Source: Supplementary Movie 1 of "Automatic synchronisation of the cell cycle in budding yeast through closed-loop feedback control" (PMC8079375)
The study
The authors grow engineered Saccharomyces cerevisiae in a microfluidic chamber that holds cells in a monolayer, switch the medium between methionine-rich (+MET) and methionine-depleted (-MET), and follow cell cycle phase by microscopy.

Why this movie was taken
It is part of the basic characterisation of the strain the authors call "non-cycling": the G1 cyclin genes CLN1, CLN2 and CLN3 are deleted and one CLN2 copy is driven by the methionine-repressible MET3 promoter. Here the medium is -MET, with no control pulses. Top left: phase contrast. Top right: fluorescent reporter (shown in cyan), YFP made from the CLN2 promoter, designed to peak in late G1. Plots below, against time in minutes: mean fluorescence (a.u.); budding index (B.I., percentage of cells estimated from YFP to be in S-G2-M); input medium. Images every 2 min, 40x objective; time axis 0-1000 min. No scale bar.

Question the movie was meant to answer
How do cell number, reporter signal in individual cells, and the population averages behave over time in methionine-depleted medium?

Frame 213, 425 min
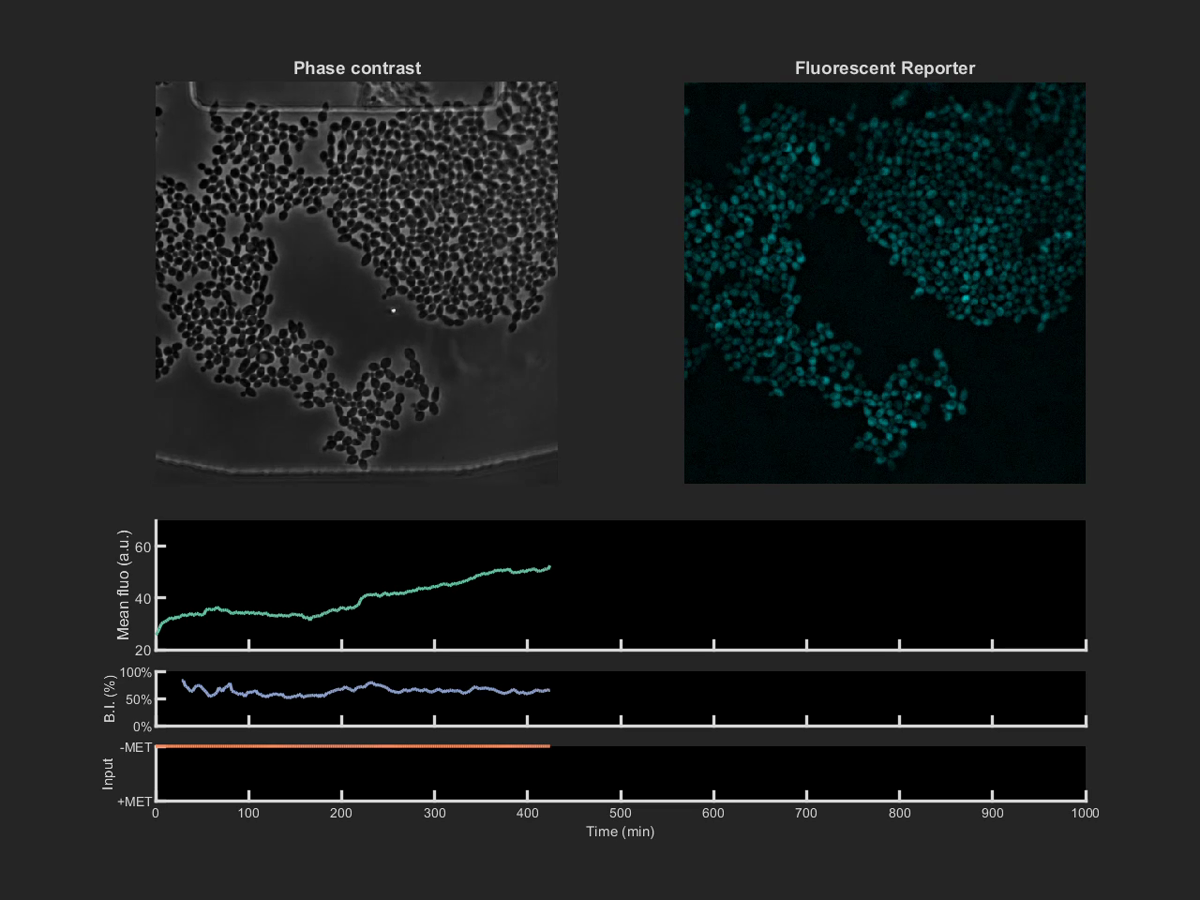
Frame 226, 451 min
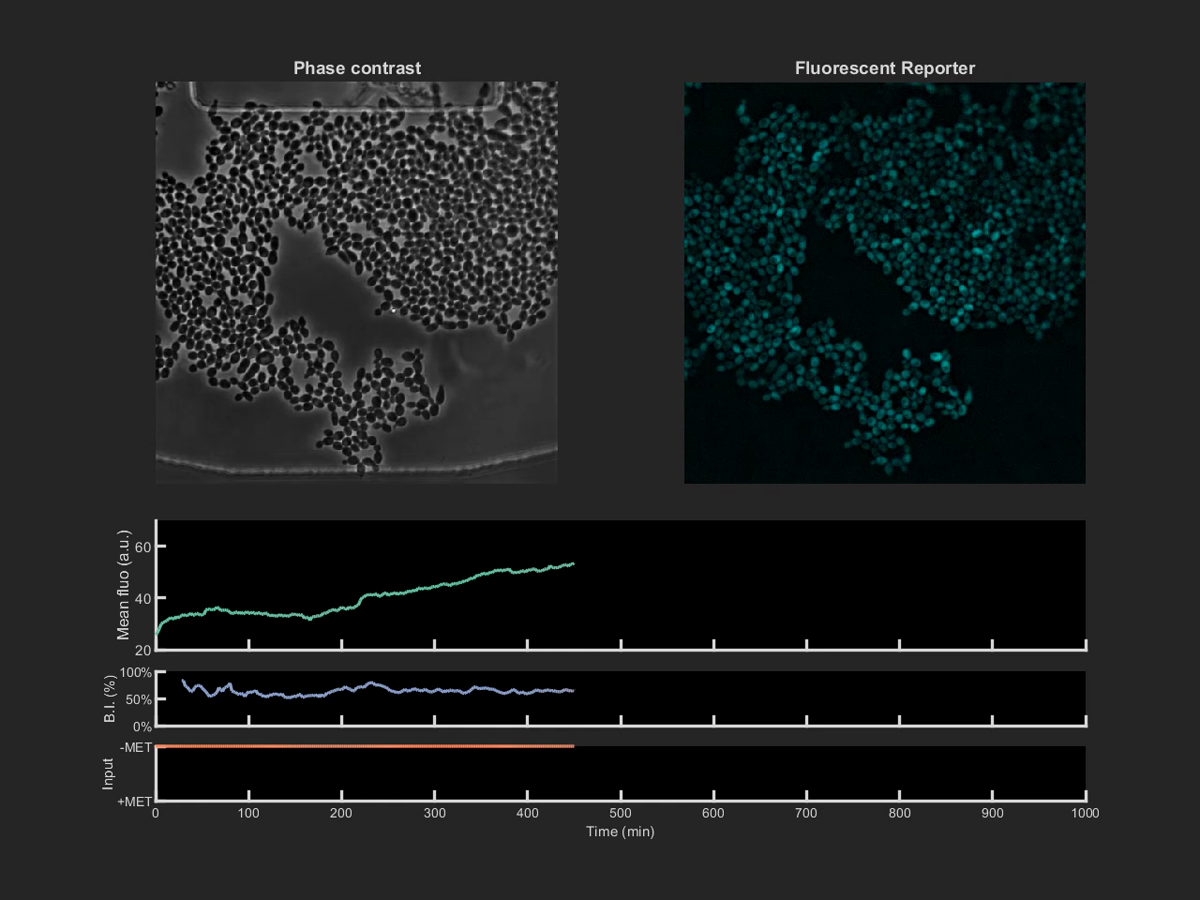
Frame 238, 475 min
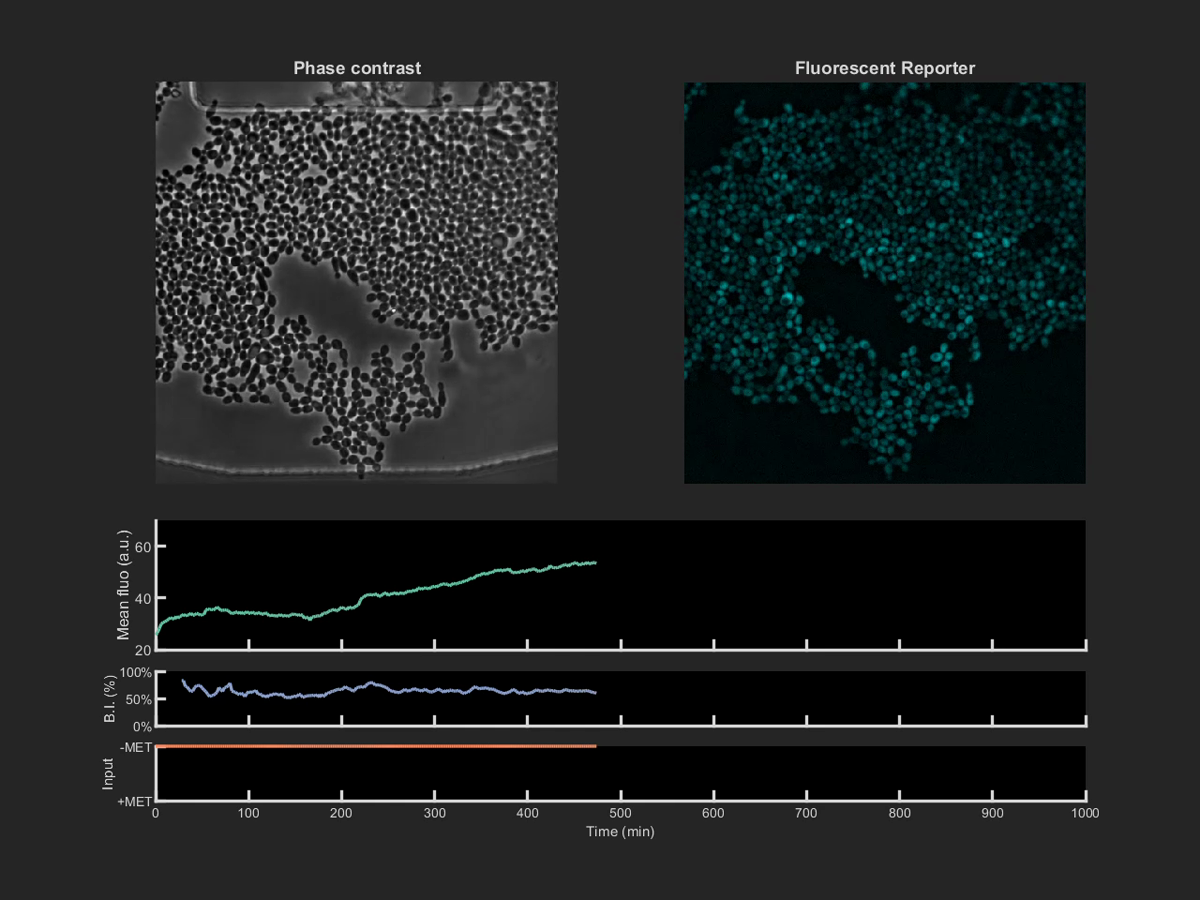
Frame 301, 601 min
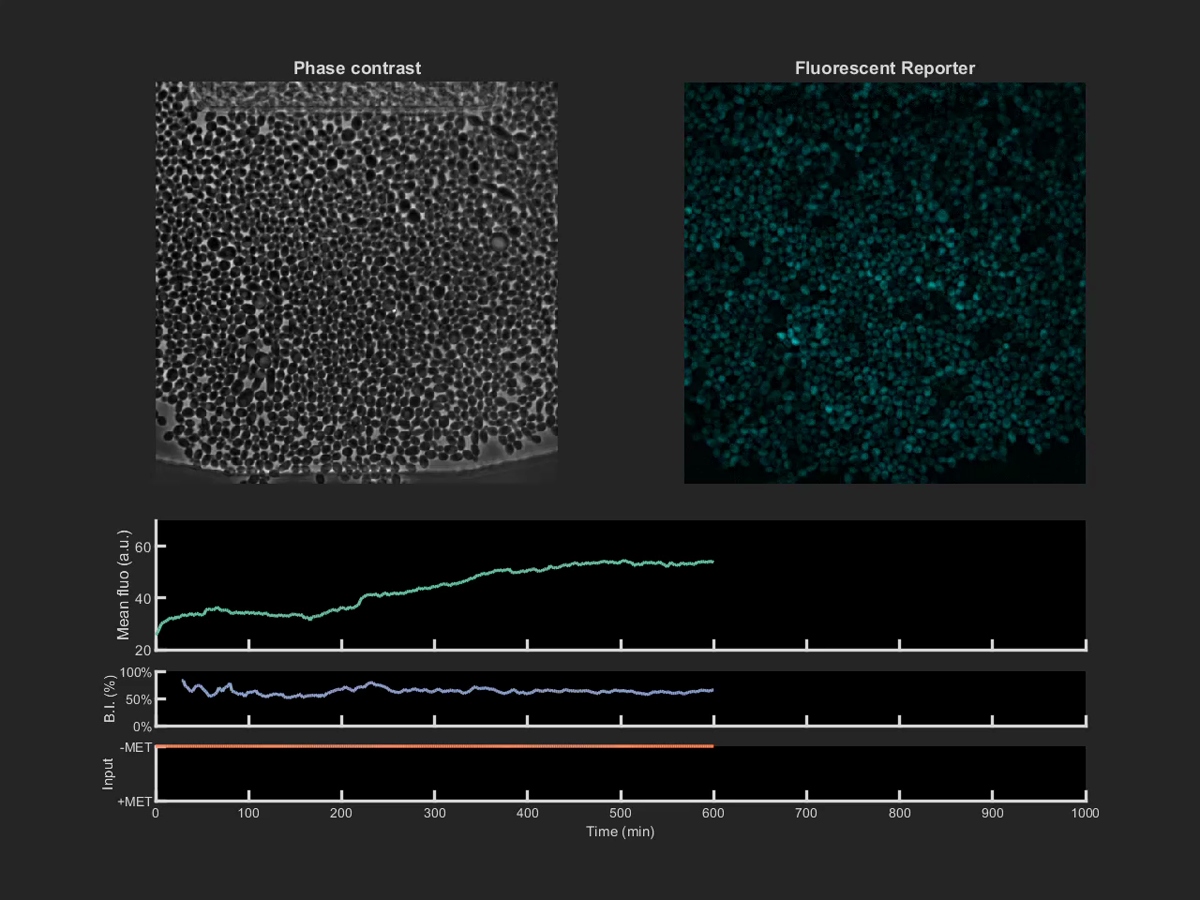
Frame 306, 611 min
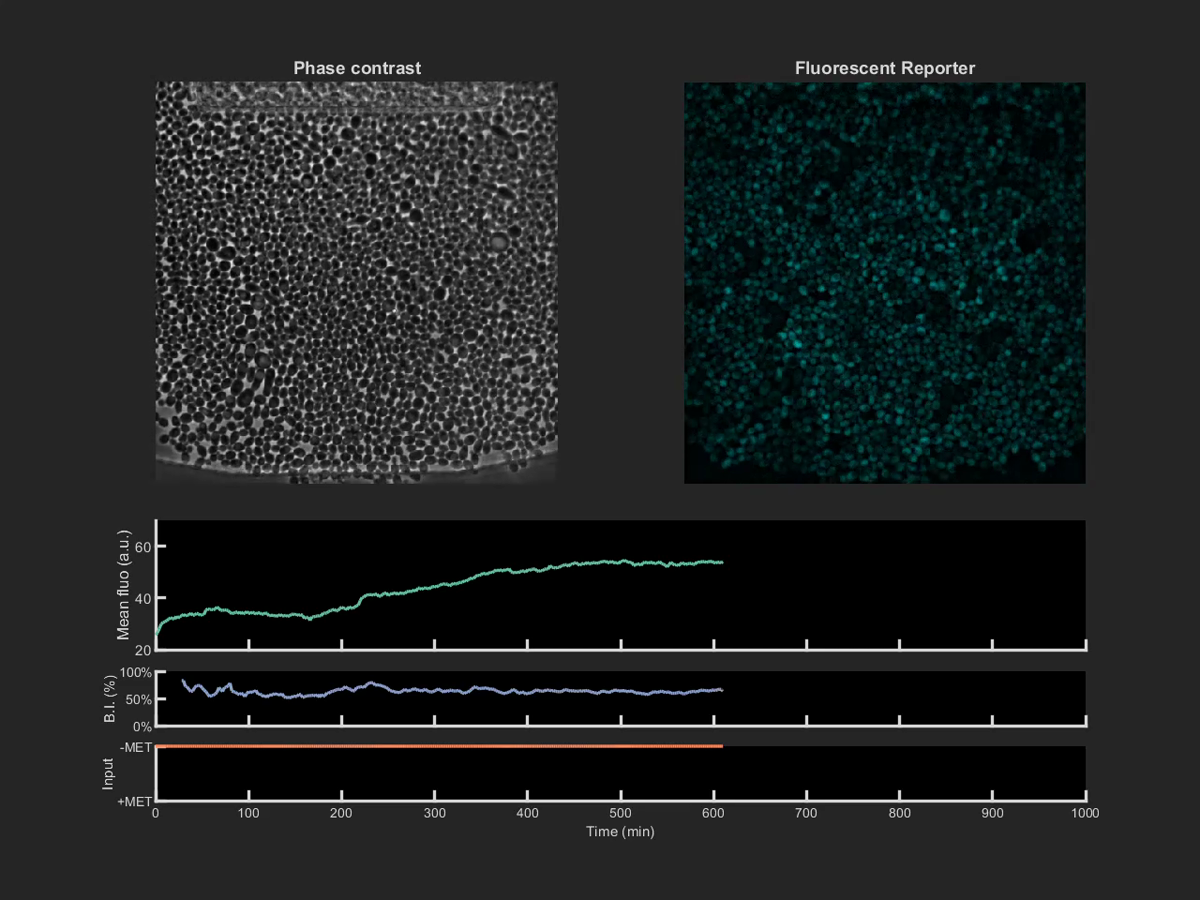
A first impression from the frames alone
Oversized cells stay at fixed chamber positions while normal-sized neighbours flow past, so their late accumulation may be mechanical retention. Seen: from about 425 to 1000 min the pale-centred cell keeps nearly the same position relative to the chamber edges. Neighbours are exchanged around it, the sheet overflows, and cells are cleared at 970 min. From about 627 min, the dark round cells at left and the long cells at lower left also appear to move very little. Inference: cells that outgrow the chamber height become wedged between floor and roof, while normal cells are pushed out. The device would then enrich arrested or abnormal cells over time, biasing the late YFP and budding index averages. The growing late minority need not mean a rising failure rate. The notes follow this cell's growth but not its immobility.

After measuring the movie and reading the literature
Some oversized yeast stay put as neighbours stream
In one crowded, very shallow yeast chamber, cells much larger than their neighbours moved far less than the cells beside them, and one stayed almost fixed for ten hours while it grew, but why they stay and whether this makes them build up were not tested.

What was not tested comes first. Whether large cells are squeezed between floor and roof needs depth images or a taller chamber. Whether retention enriches them needs lineages. Neither exists here, and one comparison went against simple wedging.

Yeast overfill this chamber and division pushes cells outwards. The pale-centred cell did not follow. It moved about 5 display pixels (about 2.6 um, scale inferred) between about frame 202 and 500, while enlarging; the montage shows a single cell. The dark cluster and long cells at left also look fixed, by eye and in a time average.

As a group, large cells were slowed. Over 20 minutes, cells of ordinary size moved a median 4.4-6.2 pixels and the largest class 1.0. Large cells moved less than small neighbours within 30 pixels in 83% of 248 and 78% of 407 windows; windows repeat cells. After 200 minutes, 10 of 26 large cells were matched in place against 2% by chance, but only 5 of 19 and 1 of 11 in earlier intervals. So some stay for hours; most were not re-found, through movement or missed segmentation.

Of five other movies, one, the same strain under 75-minute pulses, repeats it, and only for its largest cells: 2.0 against 7.2 pixels. MOESM7 shows no difference (51% of 69). MOESM8 and MOESM9 show mild paired slowing (71% of 48, 65% of 57) without retained classes; in MOESM10 large cells move faster.

The paper states a 3.5 um height, so friction on oversized cells is plausible, about 50%. Yet equally wide cells flow freely in MOESM7 and MOESM8. Size relative to the sheet, device height, adhesion or an arrested state must matter. Flow stagnation probably helps.

The wider claims fare worse. Large cells rose from 35 of 899 to 71 of 797, but only 11-13 of 48 late ones had a large predecessor in the same place, so retention alone is not supported. Removing large cells changes mean displayed YFP by 1-2%. Budding index was not tested.

The text passages, Fig. 2, Supplementary Fig. 4 and review file do not report this; Supplementary Fig. 1, which includes cell number for this experiment, stayed unopened because my calls ran out. The nearest opened paper, PMC3493551, traps mother cells by chamber height and adhesion. What remains new is an unintended instance, measured in two movies: a caution for long monolayer experiments.

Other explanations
1. Flow stagnation gives long residence and time to enlarge (about 25% as main cause; likely contributes). For: MOESM6 large cells lie near a flow divide and MOESM8 has a still zone of similar-sized cells; the pale cell held place before it was giant. Against: small cells within 30 px in Movie 1 move 2-3 times farther, although 30 px may blur fine flow structure.
2. Adhesion, or the arrested/abnormal state, rather than size (about 20%). For: equally large cells move freely in MOESM7/8. Against: graded dependence on diameter; pale cell keeps enlarging. Not separable here.
3. Segmentation, tracking or succession artefact (<5%). Against: direct montage, shifted-position null, and the same method giving the opposite sign in MOESM10.
4. Rising formation of large cells as cause of the late minority: not excluded, and favoured over retention alone by 11-13 of 48.

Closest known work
PMC3493551 (opened, keyword passages) is nearest: yeast mothers trapped by a chamber height comparable to mother size plus surface adhesion, daughters removed; geometric confinement alone is called unstable and height-sensitive. Same: size-selective retention by height. Left as new: an unintended occurrence in a growth-filled monolayer chamber, among abnormal cells of a cyclin-deleted strain, with a measured size-displacement relation in 2 movies. Note that paper combines adhesion with height, which keeps my adhesion rival open. Listed by search but not opened: PMC5425278, PMC10415209, PMC11657196 (mother retention), PMC6220194, PMC6624017 (monolayers). Search covered titles and abstracts of open papers only.

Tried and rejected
Two early segmentations merged or split cells; one run timed out; final run used every second frame. Rejected: succession of cells; simple absolute-diameter threshold; large YFP bias; retention alone as cause of the late minority (11-13 of 48). Not resolved: flattening, adhesion, lineage of large cells, budding-index bias.

